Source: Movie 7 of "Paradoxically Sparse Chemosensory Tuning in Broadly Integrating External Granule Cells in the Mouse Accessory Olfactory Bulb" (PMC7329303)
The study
The authors compare chemosensory responses of different cell types in the mouse accessory olfactory bulb using 2-photon calcium imaging, and test with electrodes how the calcium signal relates to action potentials in each type.

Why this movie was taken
It is an example of simultaneous GCaMP6f imaging and loose-seal cell-attached recording from one mitral cell in an acute slice from an adult Pcdh21-Cre mouse (Cre-dependent GCaMP6f). In these experiments the glomerular layer was stimulated electrically (20 Hz, 10 s); the frames do not mark if or when. Layout: a plot of ΔF/F (blue line, GCaMP6f fluorescence change) against time, 0 to 45 s; black ticks along the bottom, apparently the recorded action potentials; and a small inset image at top right with a 10 µm scale bar. The inset's red and blue are not explained; probably fluorescence above and below a reference. Imaging was at 30 frames per second; playback is labelled 5X speed.

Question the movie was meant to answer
How does the GCaMP6f signal of a mitral cell relate in time and size to its action potentials?

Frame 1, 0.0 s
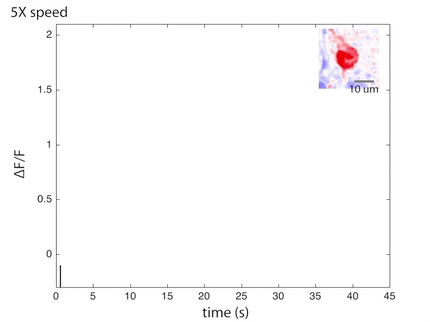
A mitral cell, the output neuron of the accessory olfactory bulb, is being recorded near the start of its trial. In the intact circuit, vomeronasal axons release glutamate onto mitral apical dendrites in the glomeruli. Sufficient depolarization triggers action potentials, which carry the message to targets such as the amygdala, while granule-type interneurons feed inhibition back onto the cell. In neurons generally, each spike briefly opens voltage-gated calcium channels. Calcium enters within milliseconds, but GCaMP6f binds and releases it over tens to hundreds of milliseconds, so closely spaced spikes should sum into a larger, smoother signal. Loose-seal recording reads the spikes without washing out the cell's contents, so the experiment can test how faithfully somatic fluorescence reports firing if glomerular stimulation drives the cell.

The cell has apparently fired one action potential, a lone tick at about 0.5 s, so it is alive and excitable but sparsely active so far. That spike is probably spontaneous, though stimulus timing is unmarked. No ΔF/F trace is drawn yet, so its calcium cost cannot be judged. If the inset maps GCaMP6f change, the soma, about 11 µm across, and its tapering process, probably the apical dendrite, already stand well above reference while nearby tissue lies at or below it. Calcium is therefore probably raised in this cell, perhaps left over from firing before the trace begins.

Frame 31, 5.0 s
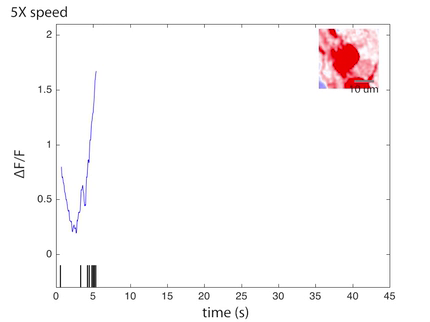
The mitral cell moves from near silence into a burst, and its calcium climbs because spikes now arrive faster than GCaMP6f and calcium clearance can reset. ΔF/F first falls from about 0.8 to 0.2 by 2.7 s as the soma fades, clearing the calcium it started with.

A spike near 3.3 s is followed by a step of about 0.2 that is falling again within half a second. Two more spikes after 4 s and a train of about six spikes from 4.8 s carry the signal to roughly 1.7, consistent with summation.

However, ΔF/F doubles to 0.4 between 2.8 and 3.2 s with no spike, and starts up again just before the 4.2 s spike. The recorded soma and its apical process brighten first, with a little neuropil beside them; more neuropil follows near 3.2 s, then two neighbours, a strong soma at the field's edge and a paler round body beside the cell. Shared glutamatergic drive, probably the glomerular stimulus, is therefore likelier than a private intrinsic burst. Subthreshold calcium entry could explain the early rise. Nearby light could add to the later signal, because an active structure along the soma's flank makes the bright mass wider than the soma itself.

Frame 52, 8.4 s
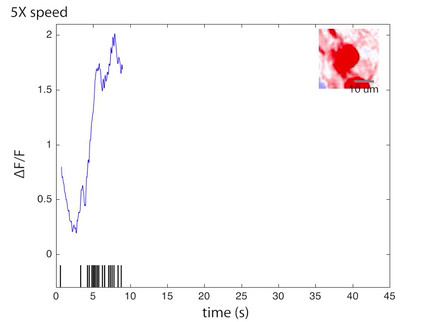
The mitral cell shifts from one dense burst to looser, clustered firing, and its calcium now reflects a balance between calcium entry and clearance. During the burst, which lasts until about 5.8 s, ΔF/F levels off near 1.7. When firing thins, it drops to 1.5 within half a second. Four spikes between 7.0 and 7.8 s then lift it to 2.0, and slower firing lets it slip back to around 1.7.

The sparser cluster reaches the higher peak because it builds on calcium, and calcium-bound GCaMP6f, left from the burst. Fluorescence therefore tracks recent spike history rather than instantaneous rate, and the earlier plateau was not full indicator saturation.

Firing probably thins through calcium-activated potassium current, sodium-channel inactivation or granule-cell inhibition; weaker input could also contribute. The apical process and surrounding neuropil brighten again with the 7 to 8 s cluster and then fade, while the soma at the field's edge stays strong throughout. Shared drive thus probably continues, and because the bright mass around the recorded soma is wider than the cell, light from active neighbours could add to its signal.

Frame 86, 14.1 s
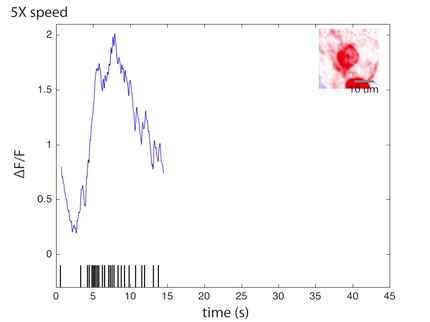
The mitral cell's firing winds down to roughly one spike per second, so calcium clearance outpaces entry and ΔF/F falls from about 1.7 to 0.75. Spikes are now far enough apart to resolve individually. Those near 10.7, 11.6, 11.9, 13.1 and 13.8 s each coincide with a jump of about 0.15 to 0.25, followed by decay. These steps resemble the one after the isolated spike near 3.3 s, so each spike adds a similar signal even on a raised baseline, which supports summation.

In the gaps, ΔF/F loses about 40% in a second. Pumps and exchangers probably extrude calcium while buffers and GCaMP6f release it, so the signal outlasts the spikes by seconds.

Fading drive, adaptation or inhibition could slow firing; the unmarked stimulus prevents separating them. The soma now shows a paler interior within a stronger rim, perhaps the nucleus containing less indicator. The neighbouring soma stays strong, so the decline is not a field-wide loss of fluorescence.

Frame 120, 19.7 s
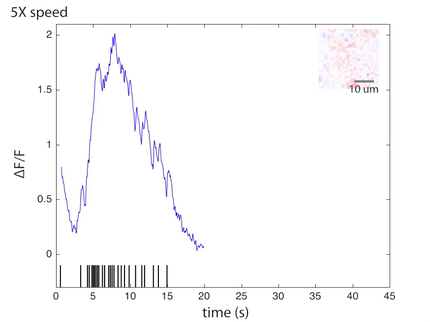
The mitral cell falls silent, leaving its calcium to drain without new entry. A last spike near 15.0 s lifts ΔF/F from about 0.53 to 0.77, a step like the other single spikes. No spike follows, and the signal roughly halves in the next second and tapers to about 0.06 by 19.7 s. The absence of further spike-like steps supports real silence rather than a lost seal.

This nearly exponential fall, with a time constant of roughly 1.8 s, is slower than GCaMP6f's usual decay after single spikes in cortical neurons. It resembles the early decay of about 1.9 s reported for calcium in the dendritic tuft of accessory bulb mitral cells after spike trains (PMC4684409). Pumps, exchangers and buffers therefore probably set much of the tail, though slice temperature and indicator load also matter. Fluorescence thus reports past firing for seconds after output stops.

The soma and its processes fade almost to reference, while the neighbouring soma lags by a second or two. Their shared return suggests that common excitation has ended, although inhibition could contribute. ΔF/F now sits below its 2.7 s minimum, further evidence that calcium was raised at the start.

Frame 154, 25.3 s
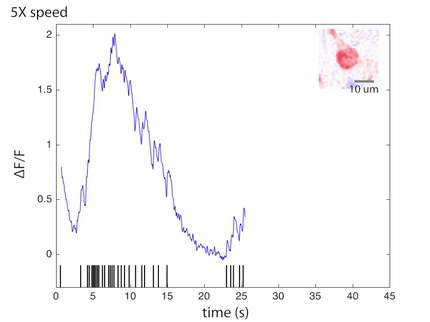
The mitral cell leaves about eight seconds of silence and starts firing again, so calcium re-enters from a nearly cleared baseline. ΔF/F flattens near zero and dips to about -0.05 by 22.6 s. Spikes near 23.0, 23.6, 23.9, 24.7 and 25.2 s then each accompany a rise of roughly 0.1 to 0.2, with partial decay between them. Because these intervals are shorter than the clearance time, the steps stack to about 0.4.

The soma brightens from the first spike and its apical process is clear by about 24 s, perhaps through spikes back-propagating into the dendrite. The strong neighbouring soma instead falls below reference, as it was at the start of the trial, so it does not join this restart; a paler round body beside the cell begins to brighten only from about 25 s. That weakens my earlier preference for drive shared across the field and makes slow bursting, known in many accessory bulb mitral cells, a plausible alternative. Such bursts can be intrinsic but are more often entrained by synaptic input (PMC7244196), so selective input, or release from inhibition, could equally have restarted this cell.

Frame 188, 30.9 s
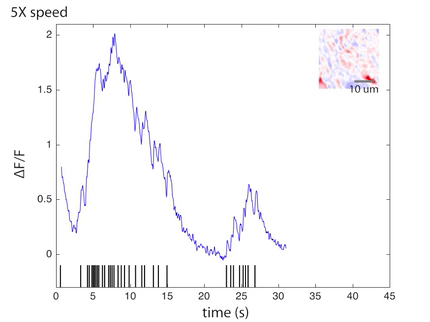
The mitral cell ends its second, weaker burst and falls silent again, so clearance overtakes calcium entry. Spikes near 25.5 and 25.9 s stack ΔF/F to about 0.64. It then drops to 0.36 during a one-second pause, and a lone spike near 26.8 s lifts it by about 0.2. No spike follows, and the signal drains to about 0.06 by 30.9 s.

Eight spikes in four seconds reached only a third of the first bout's peak. Spike rate alone does not explain this gap, because a similar two spikes per second held ΔF/F at 1.5 to 1.8 between 8 and 10 s. Leftover calcium, steeper GCaMP6f binding once calcium is raised, synaptic calcium entry, or light from neighbours active only in the first bout could have enlarged that signal. The decay takes roughly 1.5 s, close to the 1.8 s seen before, but both falls start from similar levels, so they do not test whether removal is overloaded at high calcium.

The soma and dendrite fade together into background. The strong neighbouring soma stays below reference, while the paler body beside the cell and small structures at the field's edge, probably other neurites, brighten and remain so after the cell is silent. Activity is therefore only partly shared, unlike the first bout. Intrinsic currents could have ended this bout, but inhibition remains possible.

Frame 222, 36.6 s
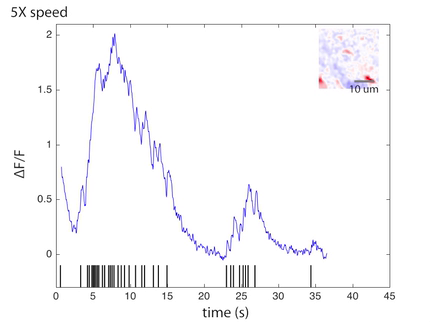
The mitral cell stays almost silent and then fires one isolated action potential, giving the cleanest view yet of what a single spike adds. After calcium clears to a flat baseline near 0.02, a spike near 34.4 s, the first in about 7.5 s, is followed by a rise to about 0.12 within half a second. The signal returns to baseline, or slightly below, by about 36 s. No calcium climb precedes this spike, which suggests entry through spike-opened channels rather than a detectable subthreshold source.

The step stands above the noise but is smaller than most on raised baselines, so my claim of near-equal steps was too strong. Cooperative calcium binding by GCaMP6f, which makes low-calcium responses disproportionately small, could explain this, although the 23.0 s spike gave a somewhat larger rise from a similar baseline.

The small fluorescence patches at the field's edge persist, so their signal is not tied to this cell's spike. Only one spike follows a pause similar to the previous one, too little to establish a rhythm.

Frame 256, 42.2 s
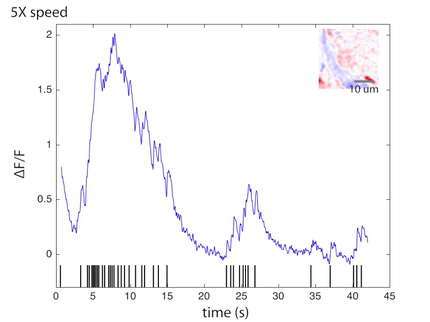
The mitral cell resumes sparse firing, first one isolated spike and then a cluster of three, and calcium enters with each instead of accumulating into a large load. The spike near 37.0 s lifts ΔF/F by about 0.2, from roughly -0.08 to 0.11, and the gain is lost within about a second of the three-second silence that follows. Spikes near 40.1, 40.6 and 41.2 s arrive before clearance finishes, so their steps stack to about 0.26, and the round soma re-emerges above reference.

The 37.0 s step was about twice those at 34.4 and 40.1 s, although all three began near or below zero. Baseline trace noise is much smaller than this difference, so cooperative binding alone cannot explain it; calcium entry per spike probably varies, as suggested for cortical neurons whose single-spike GCaMP6 responses vary beyond photon noise (PMC8060029). The slightly negative baseline could reflect lower calcium than in the reference period, bleaching or slow signal change.

The three bouts start roughly 17 to 20 s apart, compatible with the slow rhythms of about 0.05 to 0.06 Hz reported for accessory bulb mitral cells (PMC7244196). Three unequal bouts, with single spikes between the last two, cannot establish a rhythm, and synaptic drive remains possible.

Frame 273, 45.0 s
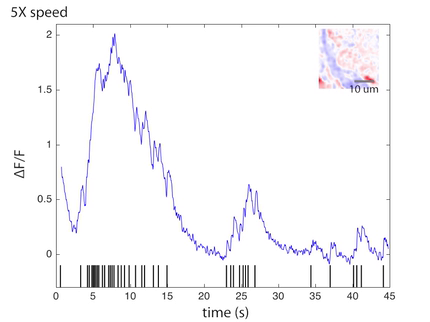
The mitral cell clears calcium from its three-spike cluster, then fires once more and reloads from baseline. With no spike after 41.2 s, ΔF/F drains from 0.26 to about -0.05 by 43.5 s and the soma fades into the background. A spike near 44.2 s lifts it by about 0.2 within a fraction of a second, and it is already falling as the trial ends. The soma faintly reappears, while the edge patches stay bright throughout.

This step matches the one at 37.0 s, whereas those at 34.4 and 40.1 s were less than half to two-thirds as large. Single spikes from a cleared baseline therefore give a variable signal, which baseline level alone does not explain. The late spikes are scattered, so the slow rhythm I suggested looks less secure.

Across the trial, single spikes are usually detectable, and bursts sum into signals that outlast firing by seconds. Somatic GCaMP6f therefore reports well when this cell fired, but less well how much: the early rise near 2.8 s had no spike, and the first bout's signal was about twice what the size and decay of the later spikes would add up to.

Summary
A mitral cell turns glutamatergic input and its own excitability into spikes. Calcium that probably enters through spike-opened channels is reported by GCaMP6f, then cleared over seconds. This cell began with raised somatic calcium, falling to ΔF/F 0.2 by 2.7 s. Its soma and apical dendrite then brightened before any spike, and a bout of 25 spikes followed from 3.3 s: a dense burst at about 4.8–5.8 s and looser clusters that took the signal to 2.0 near 7.9 s. A neighbouring soma, a paler body and processes brightened too, so shared excitation probably contributed, although the stimulus is unmarked. Firing thinned to a last spike near 15.0 s, and calcium drained to baseline by about 22 s. A second bout of eight spikes (23.0–26.8 s) peaked at 0.64. The neighbouring soma stayed quiet and only the paler body joined, from about 25 s, so its drive was at most partly shared. After another silence, the cell fired singly near 34.4, 37.0 and 44.2 s, with three spikes at 40.1–41.2 s. Adaptation, inhibition or fading drive could have ended the main burst; the movie cannot separate them.

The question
The movie answers it clearly for timing in this cell, less so for size, and only partly for mitral cells generally. Most resolvable spikes precede or coincide with a rise of about 0.07–0.27 ΔF/F within a fraction of a second (14.1, 25.3, 36.6, 42.2 and 45.0 s frames). Spikes closer together than the clearance time sum, and during silence the signal falls with a time constant of about 1.5–1.8 s (19.7 and 30.9 s), so it reports recent spike history rather than instantaneous rate. Size is not a fixed sum of spikes: steps from a cleared baseline vary two- to threefold, and adding up responses with the size and decay of those after 20 s gives only about 0.9 at the first bout's 2.0 peak (8.4 s). The rise near 2.8 s has no matching spike. Exact latency, and spike size within the dense burst, cannot be read from this plot.

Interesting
1. ΔF/F doubles to 0.4 between 2.8 and 3.2 s, before the next spike, and the soma and apical dendrite lead the neighbours. This could be subthreshold calcium entry during synaptic drive, neuropil light or a missed spike; confidence in the rise is high, in its cause low. Whole-cell voltage recording with neuropil subtraction, then calcium-channel or glutamate-receptor block, would separate them.

2. The first bout's signal is about twice what later spikes predict. Cooperative GCaMP6f binding, extra synaptic or dendritic calcium, or light from active structures along the soma's flank could each enlarge it. Confidence is moderate in the mismatch, low in the cause. Current-evoked trains at matched rates with and without glomerular stimulation, plus neuropil subtraction, would test it.

3. The neighbouring soma is active with the first bout but not the second, when only a paler body brightens. The first may be synaptically driven and the second part of the slow bursting known in accessory bulb mitral cells, which is intrinsic in some and entrained by synaptic input in most (PMC7244196). Confidence is moderate that the bouts differ in synchrony, low on cause. Marking the stimulus and blocking glutamate and GABA receptors would test whether later bouts persist.

